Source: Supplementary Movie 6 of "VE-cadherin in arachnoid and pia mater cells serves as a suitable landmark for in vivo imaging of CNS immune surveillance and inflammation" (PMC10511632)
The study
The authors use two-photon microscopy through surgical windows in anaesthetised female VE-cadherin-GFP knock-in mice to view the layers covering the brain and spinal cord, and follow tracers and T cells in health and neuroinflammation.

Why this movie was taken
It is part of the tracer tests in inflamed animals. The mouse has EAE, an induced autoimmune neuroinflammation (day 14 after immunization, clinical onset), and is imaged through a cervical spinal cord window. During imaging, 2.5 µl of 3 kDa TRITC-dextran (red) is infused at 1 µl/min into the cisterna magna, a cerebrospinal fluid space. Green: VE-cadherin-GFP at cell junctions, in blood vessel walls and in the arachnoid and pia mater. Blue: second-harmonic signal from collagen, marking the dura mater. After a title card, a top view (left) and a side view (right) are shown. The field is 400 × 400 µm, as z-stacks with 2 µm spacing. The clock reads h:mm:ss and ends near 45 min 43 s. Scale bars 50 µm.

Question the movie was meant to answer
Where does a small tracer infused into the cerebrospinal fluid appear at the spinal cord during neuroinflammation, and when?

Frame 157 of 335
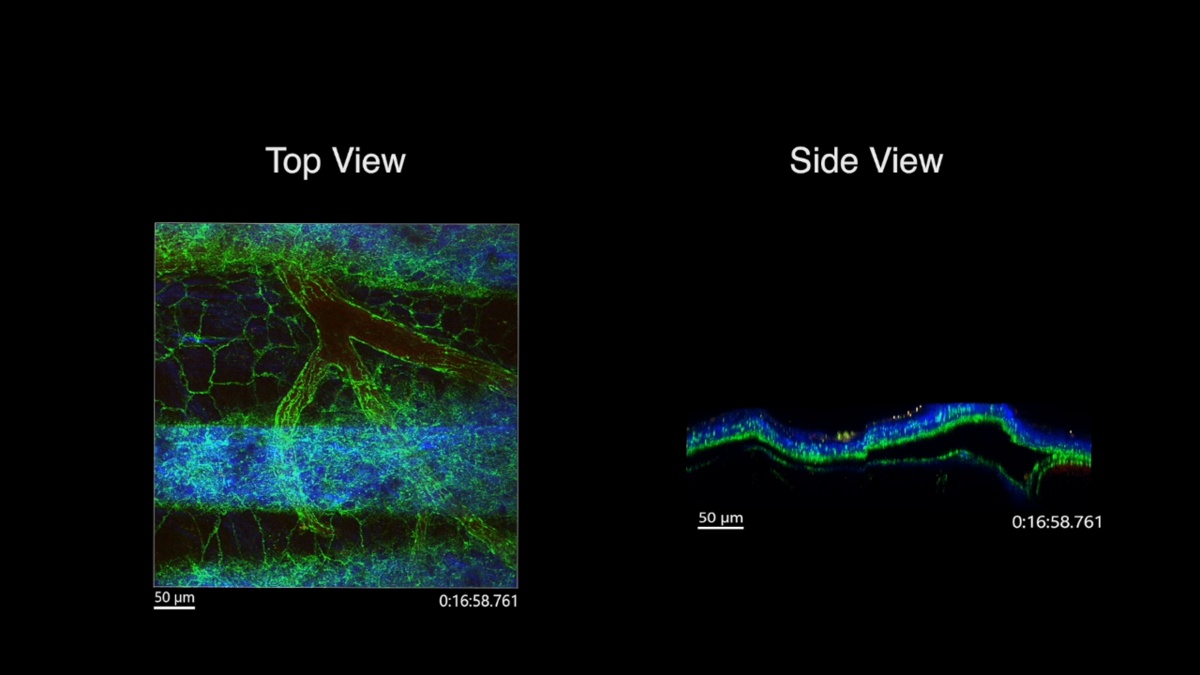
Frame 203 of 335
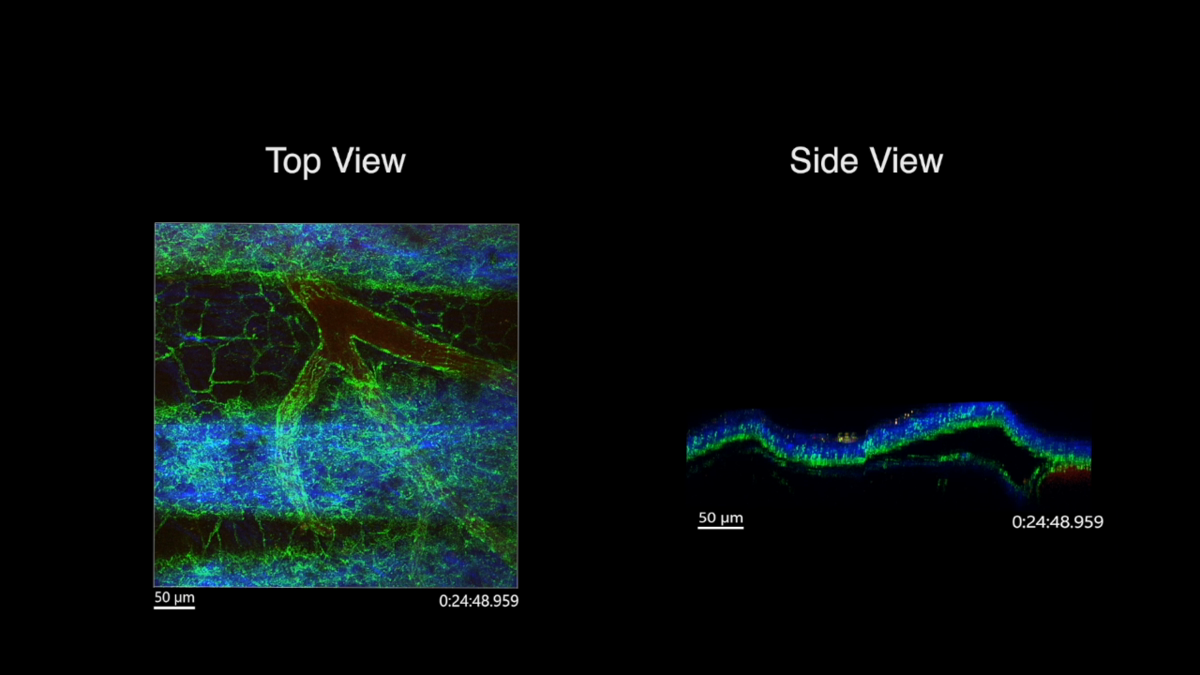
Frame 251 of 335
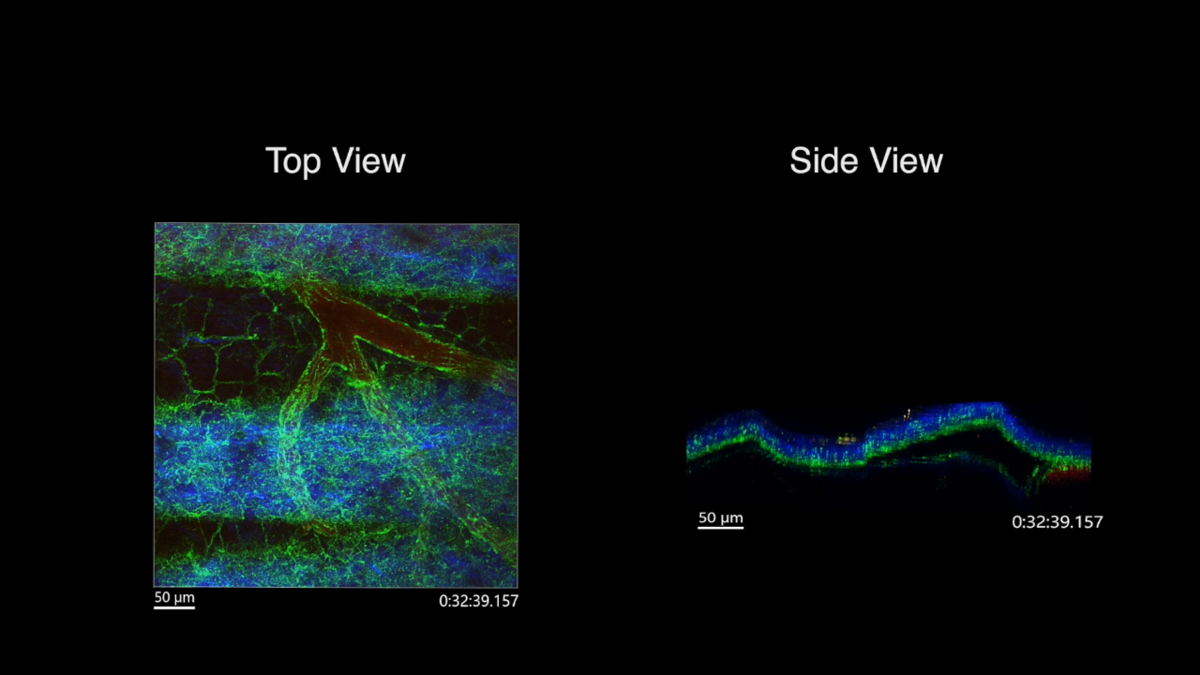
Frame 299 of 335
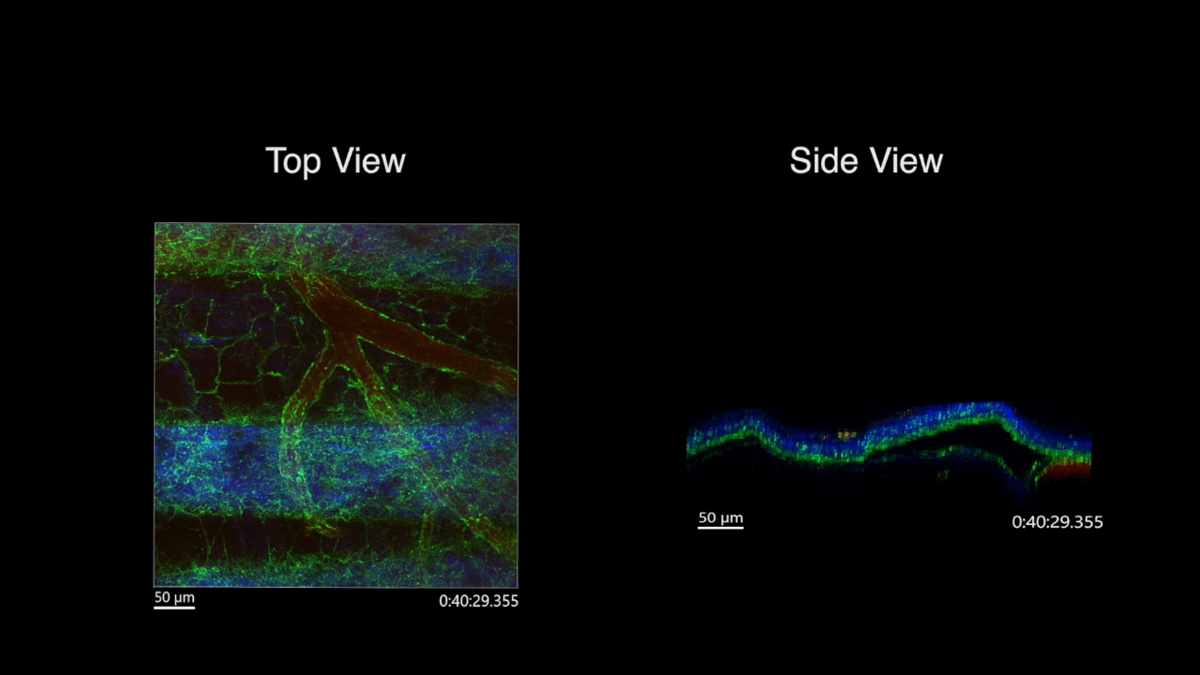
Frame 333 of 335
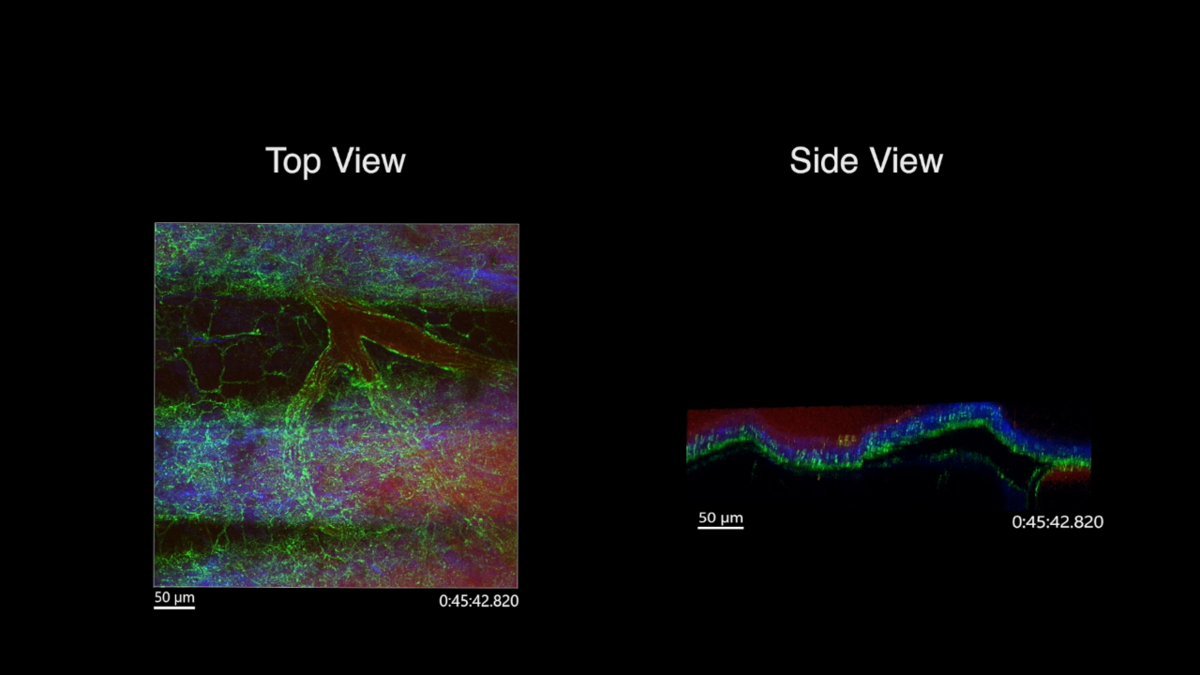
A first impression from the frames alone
Dextran arrives late from the outside and pools above the dural collagen. Seen: faint signal at one edge at about 40 min spreads across the collagen from above by 44 min; at 45:43 the side view shows a layer filling the trough outside the dura, with a flat upper limit at the top of the imaged volume, while the subarachnoid pocket below stays dark. Inference: tracer reached the dural side laterally, not through the arachnoid in this field. Escape at nerve roots, across arachnoid elsewhere, from permeable dural vessels, or around the surgical window or cannula could all supply it. Because dural-side tracer could be taken as proof of local barrier failure, its direction matters for the study's conclusion.

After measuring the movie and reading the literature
Late dye reaches the dura from outside
In one movie of one inflamed mouse, dye infused into the brain fluid sweeps in sideways over the outer face of the spinal cord's tough covering in the last five minutes, with none seen in the fluid space beneath, so a leak around the surgical site is more likely than the paper's suggested supply from the blood, though the source was never in view.

The cause was not tested: the source of the late tracer lies outside the field, there is no leak control, and this is one event in the only EAE infusion movie. What can be tested is the order and direction of filling.

If tracer crossed the arachnoid here, the barrier has failed; if it came from blood, the dura is reporting plasma; if it came from outside, the window may be reporting a leak.

Seen. The dorsal vein holds tracer from about 9 min, and the dura does not rise for about 30 min. From 40.5 min red enters at one edge of the top view; its front lies 112, 282 and 392 µm in at three successive stacks. It is not cross-talk: red at that edge rises from 35 to 116 while green and blue barely move. In the side view the space outside the dura goes from 2.6 to 67.5 in two stacks, while the vein reads 47-50. At the end the excess is 61-68 outside the collagen, 29-37 in mid-dura and zero below the arachnoid. No tracer is detected in the fluid space beneath. The flat upper edge is the top of the scan.

Against a simple reading: at 44.4 min the signal is strongest on the outer collagen surface and weaker farther out. Tracer first spreads as a film along the dura, which a leak, an epidural path or an outer-dural vessel beyond the edge could each give; scan order may also contribute.

Inferred. Local arachnoid crossing is unlikely. The blood route in the text fits poorly with the lag and the one-edge entry, but a vessel outside the field is not excluded. A preparation leak is most likely, about 65%: a gel pocket lies over the exposed cord beside a cannula wound, and others have controlled for spill onto the dura. In a healthy mouse given BSA the outer side stayed dark to 50 min, one unmatched comparison.

In the paper. The endpoint is stated and pictured. The direction and time course for 3 kDa in EAE are not plotted; the healthy 3 kDa trace stops near 30 min; the 10 kDa EAE dura trace also rises late. Figure 9 adds no view of it.

Consequence. The late dural signal in this movie should not by itself be used as evidence of drainage or local barrier failure. Deciding test: dye placed at the cannula or on the outer dura, with a wide view of the window rim, in healthy and EAE mice for at least 45 min.

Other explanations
1. Bloodstream via permeable dural vessels, the authors' 'probably': about 17%. For: dural vessels are leaky; tracer is in the vein from about 8-9 min; early signal hugs the outer dura. Against: about 30 min lag, entry from one edge, no rise of dura over the tracer-filled vein beyond about 2-4. A vessel just outside the field is not excluded.
2. Physiological escape at nerve roots or arachnoid elsewhere, then an epidural path: about 14%. For: lateral entry, surface film; spinal efflux exists. Against: epidural tissue over C2-C6 was removed; no view of the source.
3. Crossing the arachnoid within this field: about 3%. Against: no tracer detected beneath, gradient of the wrong sign. Doubt remains because black level is clipped.
4. Display, cross-talk, focus or splice artefact: about 1%. Against: a check regression, no saturation, consistent order over five stacks.

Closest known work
Nearest on this experiment: PMC10511632 (source, opened): same endpoint; differs in route, given there as probably blood.
Nearest on the confound: PMC3879644 (opened): mouse cisterna magna injection; 1-2 µl CSF leaked and was absorbed, site glued, and tracer laid on intact dura used as a leak control. Same concern; differs in readout (lymph nodes).
PMC5387098 (opened in passages): window protocol with gel pocket; no tracer-leak test found.
PMC11520187 (opened in passages): spinal CSF flow impaired in EAE, arachnoid looks intact at peak, liposomes not in dura; consistent with the dark SAS.
PMC9960470, PMC8004496, PMC5924677, PMC7979157: listings only, not opened.
Left as new: only the measured direction and timing of the outer signal in this one movie. Closed papers were not searched.

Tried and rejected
Flat upper limit as a fluid surface: rejected, it is the top of the volume. Side view at 43 min as proof of no outer tracer: rejected, the top view already shows it at the right. Cross-talk from green or blue: rejected. My first wording that the vein was level throughout, and that tracer simply filled from above: narrowed after a check. Diffusion fit as a test of mechanism: too loose. Movie 5 frame 55 is a title card, discarded. Movies 1 and 7 as blood-route controls: not matched, dropped.

